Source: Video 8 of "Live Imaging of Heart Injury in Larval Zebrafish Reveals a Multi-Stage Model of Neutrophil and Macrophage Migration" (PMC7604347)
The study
The authors injure the heart of living zebrafish larvae, 3 days post fertilization, with a laser aimed at the ventricular apex. They follow two innate immune cell types, neutrophils and macrophages, and compare this injury with cutting the tail fin.

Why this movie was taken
To view both cell types across the whole body at once. Three anaesthetised Tg(mpx:GFP;mpeg1:mCherry) larvae are stacked and labelled: uninjured (top), tail-resected (middle), heart-lasered (bottom). Green is the neutrophil reporter mpx:GFP, magenta the macrophage reporter mpeg1:mCherry, and cyan a 500 kDa fluorescent dextran injected to outline blood and lymphatic vessels. Widefield epifluorescence; the methods give a 2X objective, 28.5°C and 1-min intervals, but the file has about 313 distinct frames, so roughly 4 min each. The printed clock runs from 1.5 to 22.1 h, presumably hours post injury. No scale bar. Overall brightness differs between larvae.

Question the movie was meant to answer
Where are neutrophils and macrophages in the body over time, do they move, and by what routes, in each of the three conditions?

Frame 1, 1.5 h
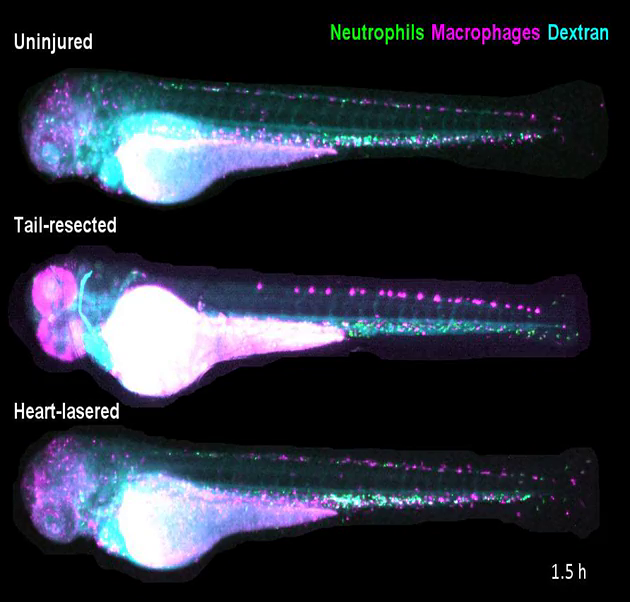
These 3-day larvae fight injury with innate cells alone, since adaptive immunity is not yet mature at this age. Neutrophils and macrophages are held in the caudal haematopoietic tissue, a niche around the vein plexus behind the yolk extension, while other macrophages patrol head, skin and trunk. From other work, wounds release cues such as hydrogen peroxide and chemokines that draw neutrophils quickly and macrophages more slowly, by crawling through tissue or travelling in blood. The experiment asks whether a heart wound mobilises this reserve as a fin wound does, and by which routes.

At 1.5 h the reserve is still stocked in all three larvae: mpx:GFP and mpeg1:mCherry cells crowd the ventral tail. In the resected larva several neutrophils already lie near the cut edge, consistent with early recruitment from the adjacent niche. In the lasered larva, bright mCherry signal, probably macrophages, lines the ventral side of the heart region, over a larger area than the smaller patch in the uninjured larva. In other lasered larval hearts macrophages reach the ventricle within 2 h (PMC9616726), so this may be early recruitment, but resident cells could contribute and arrival was not filmed. Dextran hides any neutrophils there. The yolk and the resected larva's eyes are probably largely autofluorescence, and its regular dorsal spots may be pigment cells.

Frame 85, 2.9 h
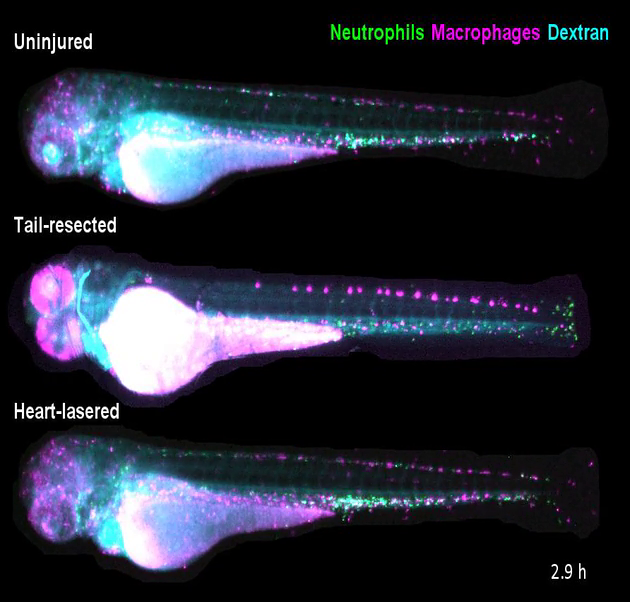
The fin wound is now drawing strongly on the nearby neutrophil reserve. In the resected larva, mpx:GFP cells grow from a few near the cut into a band along the stump by about 2.2 h, then fill in behind it by 2.9 h, roughly doubling the stump's neutrophil signal, while the caudal haematopoietic tissue becomes sparser in neutrophils. Gain at the wound with loss next door suggests redistribution, probably by crawling along wound-derived gradients, though individual paths cannot be followed here. Few mCherry macrophages have joined them, and the niche's macrophages are not obviously depleted, fitting the slower macrophage response known from other fin wounds.

The heart-lasered larva keeps its caudal reserve densely stocked, so any heart signal has not caused comparable emptying. At its heart, mCherry cells, probably macrophages, shift and regroup but keep a bright cluster on the ventral side next to the yolk throughout, larger than the uninjured larva's patch. Neutrophils over the heart remain masked by dextran.

Macrophages also patrol without a wound: several appear in the uninjured larva's ventral fin, and a few move within the lasered larva's uncut fin. The resected larva's dorsal spots stay fixed, supporting pigment cells.

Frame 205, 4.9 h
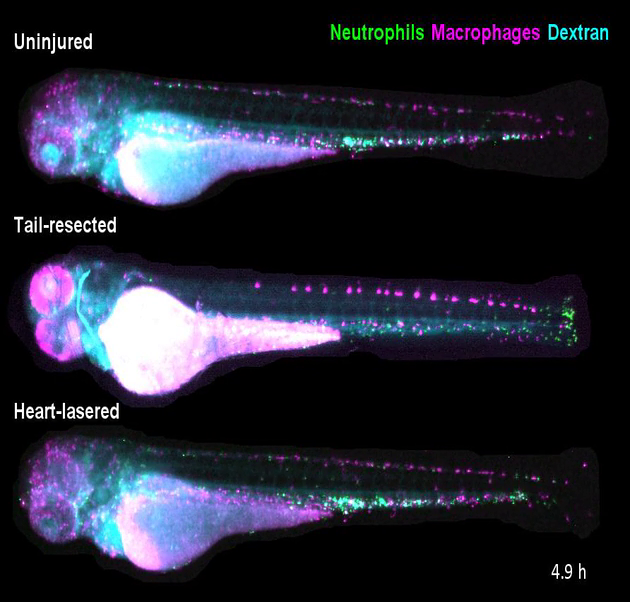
The fin wound is still recruiting neutrophils while drawing them together. In the resected larva, mpx:GFP signal in the stump rises by about 40% from 2.9 h, and cells that had been spread through it now form a tighter band just inside the cut, most clearly from about 4.5 h. Neutrophil-to-neutrophil signalling (LTB4 relay in other wounds) or a persisting edge cue could pack them. The caudal niche still holds scattered neutrophils, so the reserve is depleted but not exhausted. A few more mpeg1:mCherry cells appear in the ventral tissue near the stump, perhaps the start of the slower macrophage arm.

In the lasered larva, the caudal reserve remains dense, although its signal from both cell types has slipped somewhat more since the start than the uninjured larva's; a small release is possible, but part of this may be dimming. The mCherry cluster persists on the ventral side of its heart as individual cells shift, so macrophages probably hold station there; dextran still hides neutrophils.

In the uninjured larva, most macrophages have left the ventral fin and a lone neutrophil visits it, showing that patrols come and go without a wound, so brief changes in fin cell number are weak evidence of recruitment.

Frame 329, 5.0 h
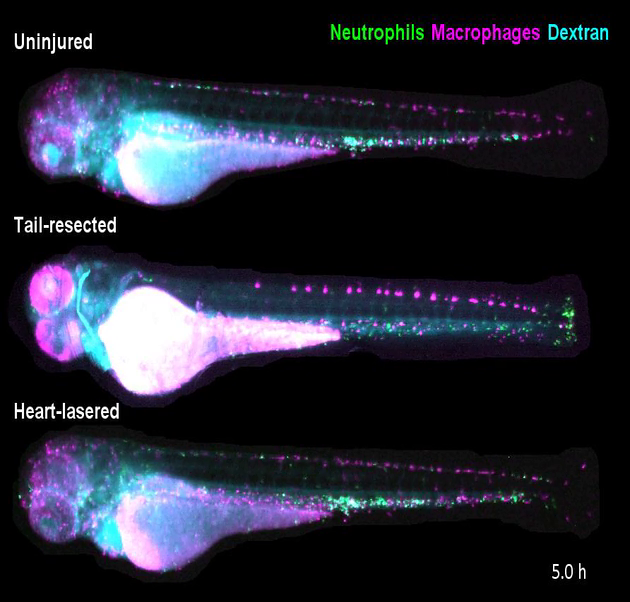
Both wounds may be sending neutrophils into the trunk as well as through local tissue. The movie holds here while the authors' arrows mark sparse, faint cells dorsal to the caudal niche, which they label as neutrophils mobilised into trunk vessels in the tail-resected and heart-lasered larvae. In the uninjured larva they mark macrophages, labelled as steady-state patrol.

A few dim mpx:GFP cells do lie above the niche in the resected fish, near faint dextran-filled vessels. Widefield stills cannot show whether they are inside these vessels or crawling beside them. Entry into blood would matter most for the heart wound: caudal venous blood returns to the heart, so even a few released cells could reach it without visibly emptying the reserve. The lasered larva's niche remains dense, which fits small-scale release but does not prove it.

Over these few minutes, the stump's neutrophil band and the broad cell distributions barely change. My earlier emphasis on crawling should now leave room for a vascular route.

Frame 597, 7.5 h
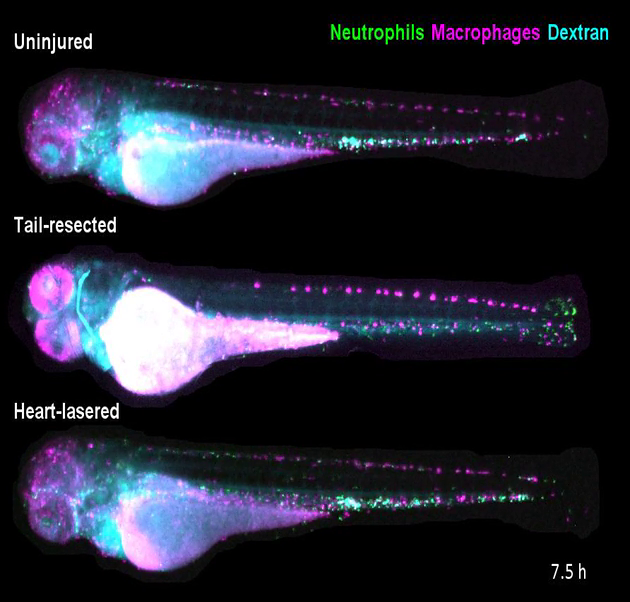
The fin wound is still neutrophil-led, but its neutrophils are no longer packed at the cut. In the resected larva, the compact mpx:GFP band of 5.0 h loosens from about 7 h into a broader patch across the stump, reaching back around the end of the trunk. Their total signal in the stump has hardly changed since 5 h, so recruitment has levelled off and this is rearrangement rather than loss. Cells may be milling or beginning to back away, though these frames cannot distinguish early reverse migration from new arrivals stopping short.

Macrophages are joining them: mpeg1:mCherry signal in the ventral stump about triples from 5.0 h as the ventral tissue just ahead thins out, suggesting local crawling. The authors label the wound neutrophil-dominated and the caudal niche depleted; the niche is sparse in neutrophils, with macrophages prominent among the remaining cells.

The lasered larva's niche stays dense, much like the uninjured larva's, so the heart wound still causes no comparable drain. The mCherry cluster on the ventral side of its heart is still there, looser and regrouping, while the uninjured larva's smaller patch fades. In other lasered hearts macrophages peak near 6 h (PMC9616726), which fits. Neutrophils over the heart remain unresolved beside the dextran.

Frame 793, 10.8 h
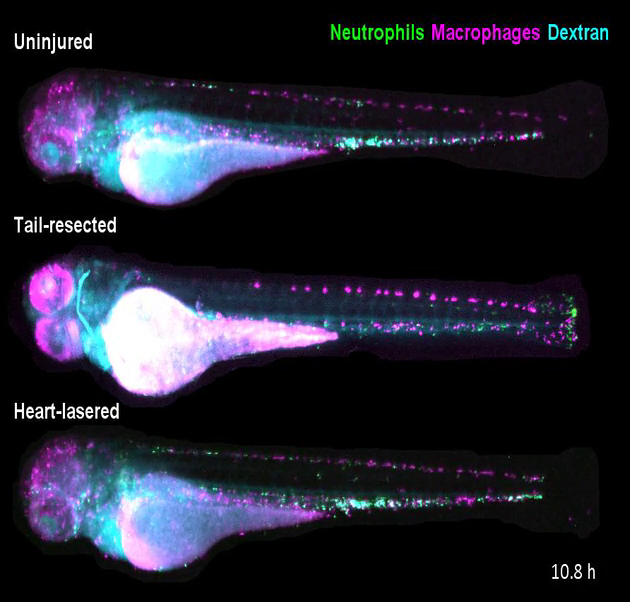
The fin wound is becoming a mixed infiltrate as the macrophage arm catches up. In the resected larva, mpeg1:mCherry cells build up behind and among the neutrophils, most clearly in the ventral stump, with some around the end of the trunk, and their signal in the stump nearly doubles. Their gradual gain fits slower local crawling toward the wound, where in other fin wounds macrophages clear debris and spent neutrophils; neither engulfment nor cell paths can be resolved here.

The neutrophils have not withdrawn, and their total signal holds steady. A bright mpx:GFP cluster gathers at the cut by about 8.1 h, loosens a little and is there again at 10.8 h, while other neutrophils stay scattered. Attraction probably persists locally, perhaps helped by neutrophil-to-neutrophil signalling.

The caudal niche remains sparse in the resected larva but dense in the other two. A few mpx:GFP cells lie above the lasered larva's niche, compatible with small-scale mobilisation, but their route is unresolved. On the ventral side of its heart, the mCherry cluster thins to a few separate cells by 10.8 h while head macrophages stay equally bright, so macrophages are probably dispersing or moving out of view rather than fading.

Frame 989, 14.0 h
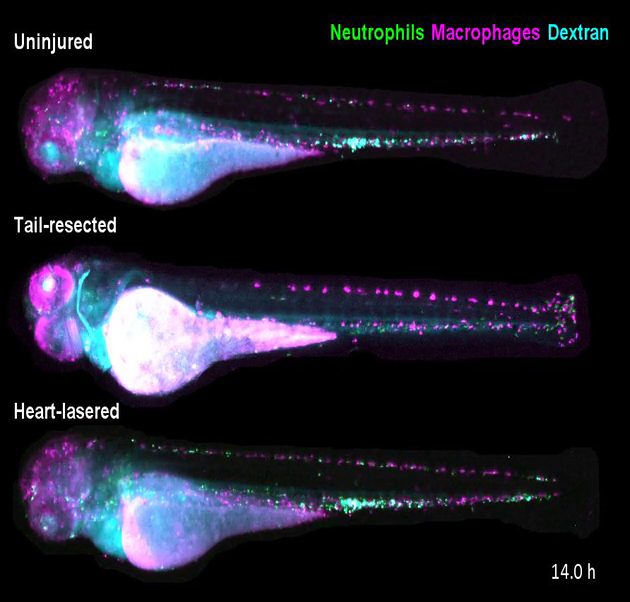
The fin wound is shifting from a mixed infiltrate toward macrophage dominance. In the resected larva, the bright mpx:GFP cluster at the cut breaks up and re-forms more than once. From about 12 h mpeg1:mCherry signal overlaps it, so macrophages are gathering at the same spot as the neutrophils or some cells carry both markers. By about 12.5 h macrophage signal in the stump passes neutrophil signal, and by 14.0 h mpx:GFP is sparser along the edge while macrophages are prominent around the end of the trunk and through the stump. Neutrophils may be crawling away, dying or being engulfed; in other fin wounds, reverse migration and macrophage clearance both help resolve inflammation, but cell fates are not resolved here. The caudal niche stays sparse in neutrophils, so large-scale return or restocking is not evident.

In the lasered larva, that niche remains dense. The last of the mCherry cluster on the ventral side of its heart disappears by about 12.6 h. Since macrophages stay raised on other lasered hearts to 48 h (PMC9616726), some may have moved deeper, where widefield blurs them; the uninjured larva's patch also faded. Elsewhere, neutrophils and macrophages keep changing position around the eye, between head and yolk, and along the dorsal trunk, suggesting continued patrol.

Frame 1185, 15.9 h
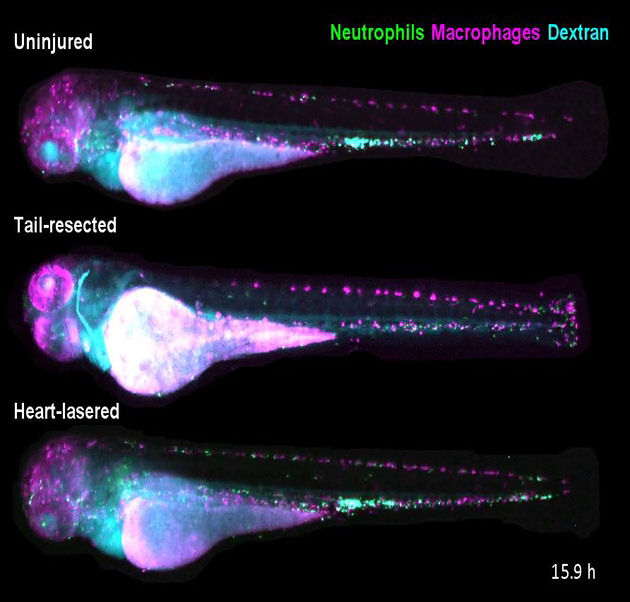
Macrophages now lead the infiltrate at the fin wound, extending the shift I described at 14.0 h. In the resected larva, mpeg1:mCherry cells that were spread through the stump and around the end of the trunk have gathered more closely along the cut by 15.9 h, while mpx:GFP cells are fewer and scattered among them. The authors mark the start of macrophage dominance at 15.0 h. Macrophages are probably still following local cues, perhaps debris and dying neutrophils; in other fin wounds they then clear cells and support regrowth, but neither is resolved here. Some neutrophils persist, so the inflammation is not resolved.

The resected larva's caudal niche remains a sparse mixture of both cell types, with no clear restocking from departing neutrophils. The uninjured and lasered larvae's niches stay dense, and neither uncut fin accumulates cells, so this succession belongs to the fin wound. Around the lasered heart, scattered cells still do not resolve into a lasting cluster beside the dextran.

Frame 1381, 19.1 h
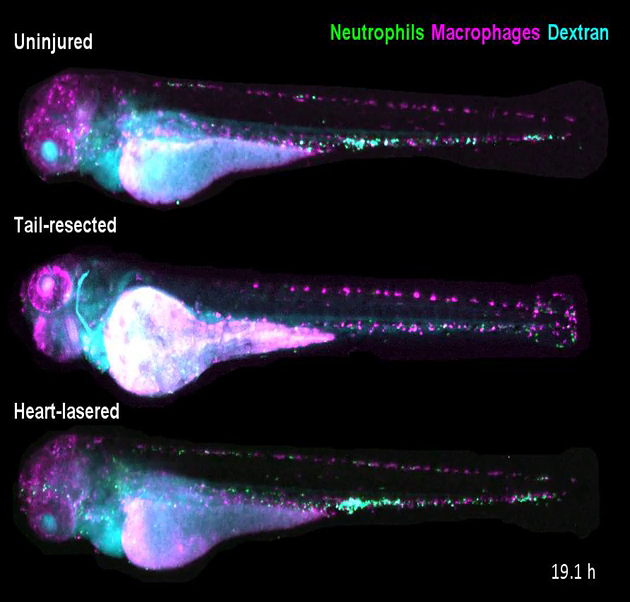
The fin wound stays macrophage-rich while its neutrophils go on declining. In the resected larva, mpx:GFP signal in the stump falls by about a third from 15.9 h, whereas mpeg1:mCherry signal falls only slightly. Macrophages still hold the edge through this interval, and some also range back around the end of the trunk and along the stump's margins, conspicuously at 19.1 h; their average distance from the cut hardly changes, so this looks like patrolling within the damaged tissue rather than a withdrawal. Neutrophils may be leaving, dying or being engulfed, and the movie does not separate these. Residual mpx:GFP cells mean neutrophil clearance is incomplete, and their sparse caudal niche shows no clear refilling, so departing cells are not visibly returning to it in numbers.

The uninjured and lasered larvae's niches remain dense. In the lasered larva, neutrophils rearrange around the eye and between head and yolk, indicating continued motility, without a resolvable lasting cluster at the ventricle.

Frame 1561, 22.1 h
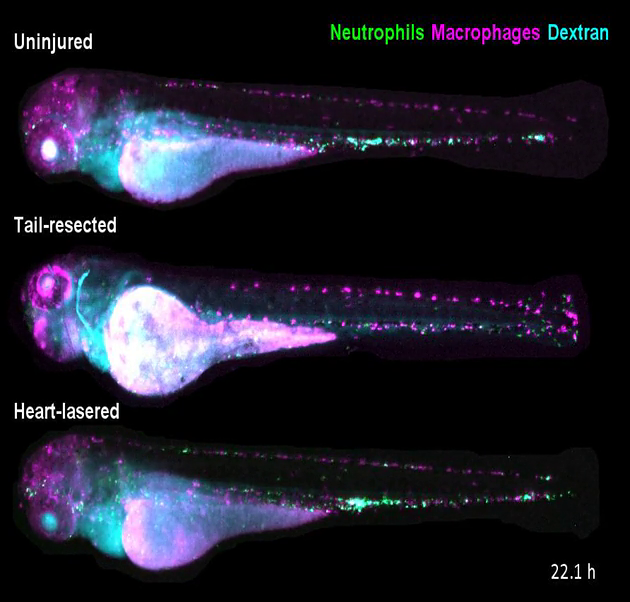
Macrophages gather more tightly at the fin wound. In the resected larva, mpeg1:mCherry cells concentrate toward the cut by about 20.5 h, and by 22.1 h they form dense clumps along its middle. The fewer mpx:GFP cells lie mostly around these clumps and farther back along the stump, at less than half their earlier peak signal. Macrophages are probably still drawn by local debris or repair signals, but clearance and regrowth are not resolved. The caudal niche shows no obvious neutrophil refilling, so the reserve remains depleted nearly a day after injury.

The heart-lasered larva's niche is still dense. Its neutrophils gather into two loose groups, above and behind the eye, which are still present though thinner at 22.1 h, without a resolvable cluster at the ventricle. Shifting cells between head and yolk also occur in the uninjured larva, so such movement alone is not evidence of cardiac recruitment.

In the resected larva, an mCherry spot shifts position in the front dorsal row, so that row probably includes motile macrophages as well as pigment cells.

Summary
At this age, larvae meet injury with innate cells, stocked largely in the caudal haematopoietic tissue. At 1.5 h all three niches hold neutrophils and macrophages, and the resected larva already has a few neutrophils near its cut. Its neutrophils build a band along the stump by 2.2–2.9 h and tighten it by 4.9 h, while the adjacent niche thins. That pairing suggests redistribution from the reserve, probably largely by crawling. Neutrophil signal in the stump then levels off until about 12 h, although the band loosens by 7.5 h and a cluster forms again from about 8.1 h. Macrophages rise steadily from about 7 h, gather at the same spot as the neutrophil cluster at about 12–13.5 h and pass neutrophils in displayed signal by about 12.5 h; the authors mark dominance at 15.0 h. Neutrophil signal falls to less than half its peak by 22.1 h, when macrophages clump at the edge. Some neutrophils remain and the niche does not visibly refill, so inflammation has not ended. The uninjured and heart-lasered larvae keep dense niches. In the lasered larva, a cluster of mCherry cells, probably macrophages, lies on the ventral side of the heart from 1.5 h, thins after 7.5 h and is gone by about 12.6 h. Any demand from the heart wound is therefore small, or supplied locally.

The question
Partly answered. Location and timing are clear for the fin wound: neutrophils concentrate at 4.9 h, the infiltrate is mixed at 10.8 h, and macrophages lead at 15.9 and 22.1 h. The uninjured larva shows that both cell types move without injury while its niche stays stocked. At the lasered heart, macrophages can be judged roughly because dextran does not share their signal: they are more abundant than in the uninjured larva early on, but their arrival was not filmed. Neutrophils there are masked by dextran. Routes are not established here. Loss next to gain supports local movement into the stump; the authors' arrows at 5.0 h label vascular mobilisation, but widefield images cannot place those cells inside vessels. Companion movies at 6 h do show neutrophils rolling in the caudal vein after a fin cut, and macrophages after heart laser. Each condition has one larva.

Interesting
Neutrophils in the uninjured and lasered niches condense into a bright cluster just behind the yolk extension, visible by about 5–7.5 h and most compact near 14–17 h; the uninjured one is looser by 22.1 h. This could be a favoured niche site or local proliferation, and dextran signal overlaps it, so uptake by scavenger endothelium of the caudal vein (known to take part in particle clearance, PMC9665412) may contribute. I am fairly sure of the clustering, unsure of its cause; photoconversion, EdU labelling and undyed controls would help.

Fin-wound leukocytes gather, loosen and regather, clearly for neutrophils and less so for macrophages later. This could reflect pulsed signalling or swarming, or just chance movement in one fish. Moderate confidence; single-cell tracking in several larvae, with LTB4 signalling blocked for the neutrophil phase, would test it.

The mCherry cluster at the lasered heart fades between about 7.5 and 12.6 h although macrophages stay raised on other lasered hearts to 48 h (PMC9616726). The cells may disperse, or move deeper where widefield blurs them; the uninjured larva's smaller patch fades too, so growth or focus could contribute. I am fairly sure of the fading, unsure of its cause; heartbeat-synchronised light-sheet imaging of both conditions would separate these.

